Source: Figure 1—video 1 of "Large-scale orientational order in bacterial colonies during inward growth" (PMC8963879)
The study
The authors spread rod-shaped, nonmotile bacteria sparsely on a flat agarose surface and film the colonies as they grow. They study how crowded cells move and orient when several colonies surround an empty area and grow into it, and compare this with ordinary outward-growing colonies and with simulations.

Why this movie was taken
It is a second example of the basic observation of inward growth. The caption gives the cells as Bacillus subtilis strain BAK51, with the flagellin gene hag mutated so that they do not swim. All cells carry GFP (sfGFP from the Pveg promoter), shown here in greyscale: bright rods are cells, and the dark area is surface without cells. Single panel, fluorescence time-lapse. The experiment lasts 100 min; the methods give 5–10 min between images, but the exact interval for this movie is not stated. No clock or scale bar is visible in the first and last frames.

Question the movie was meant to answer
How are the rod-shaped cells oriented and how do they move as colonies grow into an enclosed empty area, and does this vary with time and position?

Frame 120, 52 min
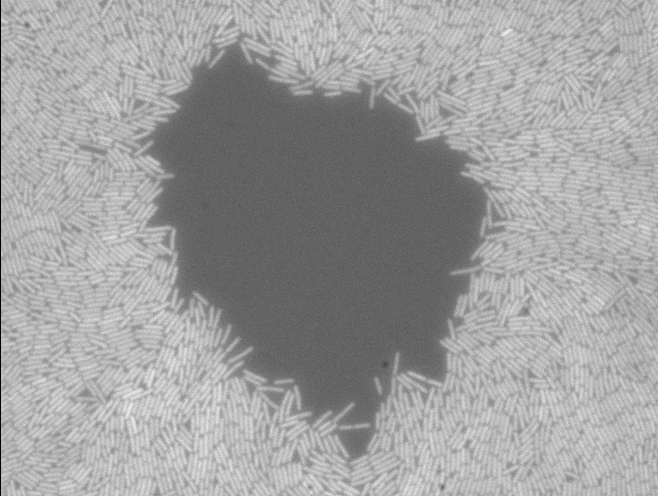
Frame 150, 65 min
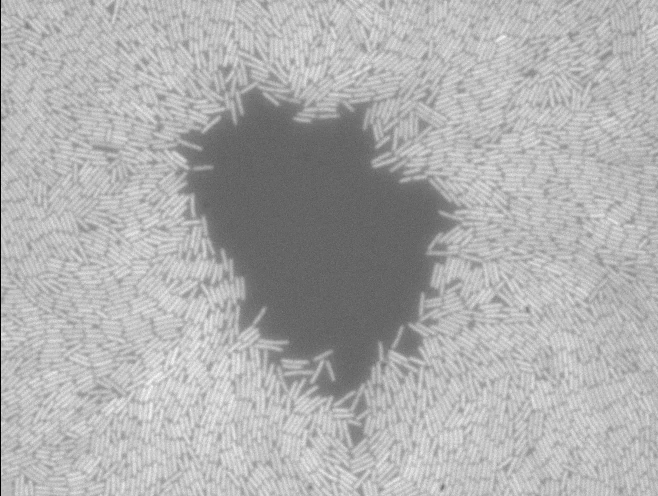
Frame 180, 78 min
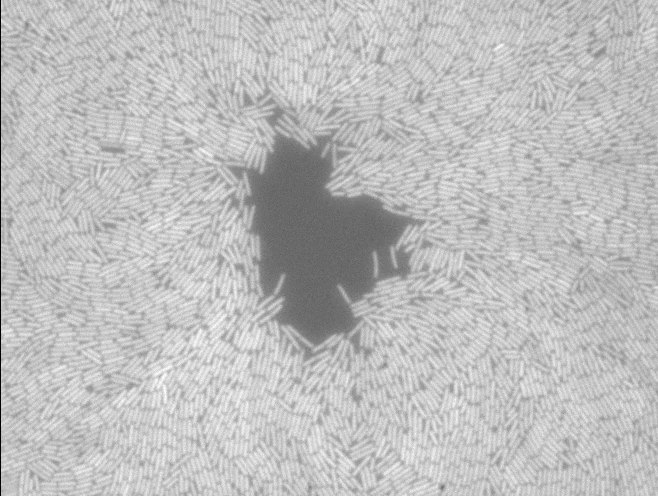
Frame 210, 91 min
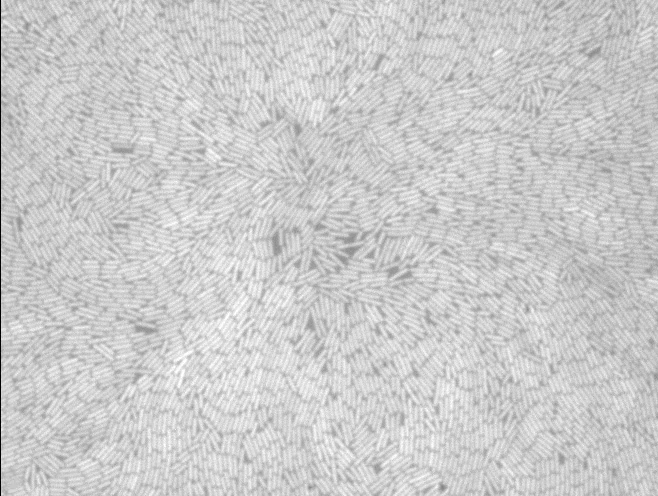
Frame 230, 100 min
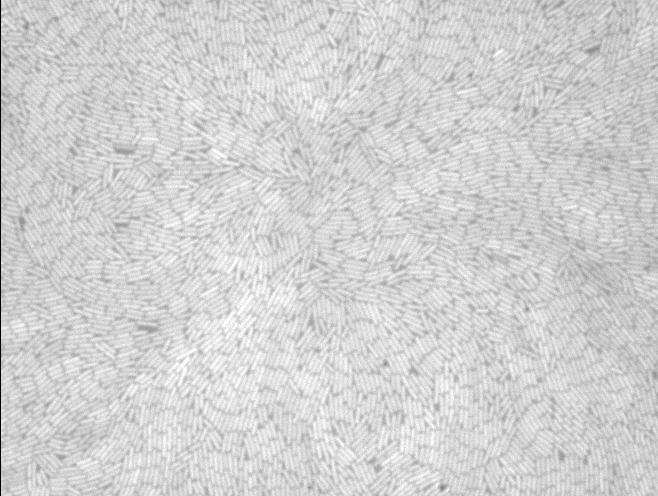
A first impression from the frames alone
Inward flow stops across the whole layer within minutes of closure. Seen: tissue moves inward until the last slivers fill, then shifts by less than a tenth of a cell length between about 96 and 100 min, even at the margin. Inference: the gap acted as the sink for the visible flow, and once it vanished the resistance was felt many cell lengths away almost at once, as in a nearly incompressible packed layer. Growth must then go into residual pockets, outward elsewhere, upward, into compression, or slow down. At the local expansion estimated earlier (about 5% in 22 min) the visible tissue would add only about 2% in 9 min, so pockets could absorb that part; the flow from outside the field must be redirected or halted.

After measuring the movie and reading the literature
Crowd of bacteria halts once gap closes
In one movie of one bacterial layer, inward drift across the whole view fell about tenfold in the two images after an enclosed gap filled; it had already been slowing for half an hour, and the one comparison movie, of another species, did not stop this way.

Dense rod-shaped bacteria growing around an empty patch push one another into it. The first reader noticed that when the patch filled, the whole visible layer stopped. The stop is real in this one closure; its cause is untested, because cell elongation, layer height and motion outside the view could not be measured.

The movie holds only 24 real images, so the claim rests on two steps after closure. Tracking gives a typical shift of about 6 px per step for most of the movie, 4.0 px as the hole fills, then 1.8 and 0.5 px. A cell is roughly 20 px long by eye, so the last shift is 2-3% of a cell. The margin stops too: at 240-300 px the inward shift goes 3.2, 1.3, 0.27 px. Distinct images and a normal brightness step argue against a held frame or short interval.

Against a simple sink: inflow at 250 px had already fallen about 45% in the 35 min before closure, then fell about ninefold. The first reader named prior decay as refuting; it is partly met. A shrinking sink with drag could do this, but so could slowing growth, and a confluent layer with no closing hole also slows. No outward flow followed, and the final step shows no centre-to-margin order.

For the sink: before closure about 80% of the area filled was delivered across 250 px, so cells were mainly pushed in from outside the view, and the steepest fall coincides with closure. Just afterwards more tissue entered the outer ring than the inner, while dark pockets shrank, consistent with brief compaction. 'Nearly incompressible' remains an inference.

The stop repeats in 0 of 1 testable movie. In the E. coli movie the hole vanishes at about 74 min, yet cells 100-140 px away still move inward 0.24, 0.15 and 0.11 px per image at 78, 86 and 98 min, against 0.32 just before closure; by 114 min it is 0.05, near what I can resolve. Species, thickness and setting all differ, so the contrast has no known cause. The other annulus and simulation movies end too early.

The source figures I opened plot velocity only up to closure; afterwards it says only that simulated lanes buckle. Several supplements stayed unopened. The nearest other paper opened shows growth-pressure gap closure in animal cells. This is an expected consequence of known mechanics, newly measured in one colony.

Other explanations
(1) Growth was already slowing for another reason (nutrient, oxygen, light) and this coincided with closure: about 25% as the main cause, and a likely contributor. For: the 45% pre-closure fall; the confluent layer in Fig5-video2, with no hole to close, also slows (dvx/dx 0.008 to 0.003 per image). Against: the much steeper fall comes at closure; brightness keeps its rate, though GFP is not growth. Untested: cell elongation.
(2) Growth went on but turned upward: not exclusive with the sink; cannot tell. For: brightness rises about 1.2% per step without in-plane expansion; the paper reports second layers near the critical radius. Against: brightness rose equally before closure, and no bright second-layer patch appeared.
(3) Artefact (held frame, shorter last interval, tracker locked to fixed pattern): about 5%. Against: distinct images, normal brightness step, and the same tracker finds 4-7 px earlier. Irregular timing cannot be excluded.
(4) Flow reversed just outside the field: untestable; flow inside is still weakly inward (about -0.3 px).
The remaining 5% is for causes not considered.

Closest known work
Nearest opened: PMC8963879 (source): same movie, growth-driven inward flow, calls colonies not compressible, velocity set by geometry; its velocity plots that I saw stop at closure. PMC13404738 (opened, passages; 2026 preprint): growth-generated compression closes gaps in animal epicardial sheets, front cells slow near the end, and after closure traction stays but loses direction; animal cells over about 21 h, and no field-wide post-closure velocity in the passages read. Not opened, listing only: PMC4208374 (E. coli, compressive forces and planar-to-bulk transition), PMC11809470 (growth-induced pressure inhibits growth in confined yeast). What is left as new: the measured post-closure flow in one B. subtilis layer, and its difference from one E. coli layer.

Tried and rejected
Single-cell elongation was not attempted: at about 1% growth per step a cell gains about 0.2 px, too little over two steps. Affine-plus-sink fits to the tracked motion gave unstable expansion early on, so sector-averaged fluxes were used. Exponential fits to the E. coli decay did not give usable time constants (one fitted offset was negative). No strict noise floor was measured for either movie; a one-image-lag check in E. coli gave a median 0.27 px, including drift, so the latest E. coli values, about 0.3 px summed over six images, are near what I can resolve. The 78-98 min values are larger (0.7-1.4 px over six images). A short last interval was checked with brightness and not supported.

